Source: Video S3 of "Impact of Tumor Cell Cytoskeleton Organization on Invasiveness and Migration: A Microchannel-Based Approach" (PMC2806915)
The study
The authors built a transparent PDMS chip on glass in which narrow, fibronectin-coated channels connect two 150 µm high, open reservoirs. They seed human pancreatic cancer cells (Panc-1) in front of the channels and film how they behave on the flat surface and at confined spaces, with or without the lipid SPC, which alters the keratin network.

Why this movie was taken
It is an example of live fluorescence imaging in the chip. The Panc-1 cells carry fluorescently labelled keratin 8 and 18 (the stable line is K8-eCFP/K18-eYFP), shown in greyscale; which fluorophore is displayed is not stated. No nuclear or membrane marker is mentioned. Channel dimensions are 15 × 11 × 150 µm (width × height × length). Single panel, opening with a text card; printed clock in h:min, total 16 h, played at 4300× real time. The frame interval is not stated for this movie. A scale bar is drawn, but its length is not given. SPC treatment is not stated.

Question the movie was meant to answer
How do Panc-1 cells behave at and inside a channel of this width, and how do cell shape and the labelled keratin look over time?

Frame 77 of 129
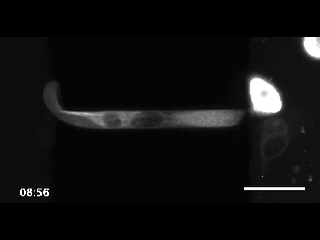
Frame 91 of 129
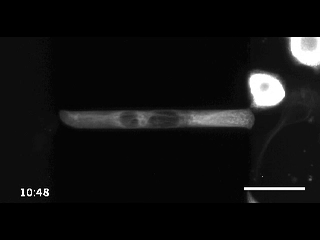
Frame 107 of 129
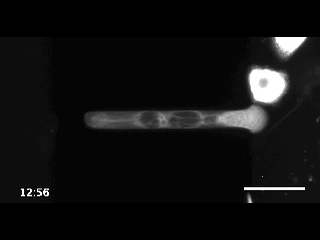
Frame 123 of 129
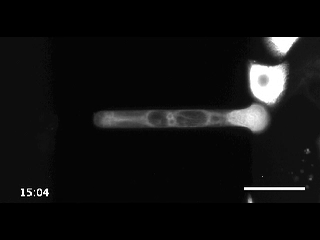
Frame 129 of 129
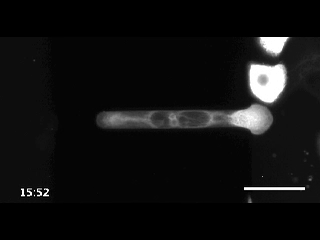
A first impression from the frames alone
Front keratin network separates from the perinuclear cage and compacts into a wedge-backed plug. Frames show keratin ahead of the ovals acquiring a sharp rear boundary that tapers toward the ovals. It then shortens and brightens, while the caged ovals keep their form and a dim zone crossed by a few strands develops between plug and cage. The notes describe compaction. The extra point is that keratin seems to split into two mechanical domains: a fairly rigid cage and a collapsing front mesh joined by a few tethers. Inference: actomyosin contraction or rearward flow may condense the front network when the tip cannot gain traction. A poroelastic squeeze, with cytosol moving separately from filaments, is an alternative. Greater height outside the channel could explain brightening in the bulb, but less readily the sharp boundary still inside the channel.

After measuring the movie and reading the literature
Front keratin slides backward onto advancing cell body
In one pancreatic cancer cell at the end of a narrow channel, the keratin mesh at the front slid backward while the rest of the cell crept forward, and a bright, tapered keratin plug shortened between them with a dim gap behind it.

Everything here concerns one cell. No second cell with bright front keratin, volume dye, depth series or actin image exists in these data, so cause and mechanism are untested. The one test of a stall-triggered slip that could be run came out against it.

The first reader saw keratin at the front of a Panc-1 cell separate from two caged ovals and compact into a wedge-backed plug at the channel exit. The shape change is real. From frame 97 to 129 the in-channel plug shortens from 33 to 10 µm, while the ovals keep their spacing. The gap widens, then levels off. The cell still fills the channel beside the wedge, so the keratin tapers rather than the cell. The boundary predates frame 92 and does not sharpen. The plug gains no share of total signal, since plug and body rise 15% and 18%, and its bulb doubles in area. In-channel brightening is 28% relative to the body, so true density is not established.

The useful addition is motion. Windows moving with the plug show rearward texture motion in 15 of 15 blocks and 111 of 114 frame pairs, at about 0.2 µm/min; a coarser filter gives 101 of 114. The body, tracked with the same code, is never rearward in 135 pairs. A known shift is recovered. The plug's rear face is thus where backward-moving front keratin meets the forward-moving body. Passive extrusion alone predicts the opposite texture motion.

Several results limit this. All three time lags agree in only 8 of 18 fine and 6 of 18 coarse windows, so the texture changes quickly or only a layer moves. Flow is unrelated to tip speed (rho 0.02) and scattered before frame 78, which removes the stall-clutch reading. The only other, very faint channel cell moved forward in 5 of 5 windows. Apparent rearward flux is too large for a closed contracting mesh, so disassembly, return flow or surface-only motion must also act. Load-bearing tethers and an actomyosin drive remain inference.

The source paper shows a fixed cell with front keratin but, in the figures and text examined, no keratin flow or plug. Retrograde keratin flow is known in keratinocytes on flat surfaces and stripes, with a perinuclear sink in models. What remains new is a single example inside a closed channel, meeting an advancing caged body.

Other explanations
1. Thickness and optics: the bulb is outside the 11 µm channel and may be taller. For: bulb area doubles (374 to 753 px), plug share of signal is constant, and only 28% in-channel rise remains after normalising. Bulb haze adds some. Against: cannot move texture rearward. Probably explains much of the brightening; about 0.15 as sole cause.
2. Passive piston: forward body motion is shown and supplies part of the shortening. Against as sole cause: 111 of 114 plug pairs rearward. About 0.05.
3. Poroelastic squeeze: needs a volume dye; not excluded. About 0.1.
4. Keratin turnover as main cause: fits the flux mismatch; does not itself move texture. About 0.1; likely accompanies flow.
5. Tracking alias or texture of a thin surface layer: fine and coarse filters, both halves, body and synthetic controls argue against alias; poor long-lag agreement leaves a surface layer or fast decorrelation open. About 0.05 for alias; surface layer cannot tell.
6. Two mechanical domains joined by tethers: constant oval spacing is seen; tether loading is untested. Cannot tell.

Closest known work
PMC7067805 (opened in passages and one long section) is nearest: K5-YFP keratinocytes on flat substrates and 15 µm stripes show retrograde front keratin flow (up to 0.9 µm/min), slow near the nucleus and similar to actin flow. What is left as new: one Panc-1 cell in a closed channel, with rearward front keratin against a forward-moving caged body and a plug and gap at the exit.
PMC4379186 (opened in passages): inward transport with perinuclear disassembly; no confinement.
PMC2806915 (source, opened): static front keratin, Fig. 2b.
PMC12207734 (opened in passages): vimentin in confinement; no keratin plug.
PMC13558057 (search result only): nuclear escape from the keratin cage under stretch; not opened.

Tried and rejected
Stall-triggered clutch: rejected, rho 0.02 (n=47 frames) and same flow with fast and slow tip. The earlier statement that the mesh was almost still at frames 74-78 is narrowed: pooled -0.2 to -0.4 at x=210-230 but +1.4 at x=238, and unpooled frames 72-77 scatter from -2.0 to +0.4. The earlier statement that several lags agree is narrowed to 8 of 18 and 6 of 18 windows. First boundary finder jumped to oval rims, and the backward peak tracker lost the rim before about frame 96: values discarded. Forward Lagrangian tracks drifted onto the boundary. Frames 67-72 gave no reliable plug velocity. Second-cell test in the faint cell: forward, weak signal. Nuclear identity of the two ovals is not established.

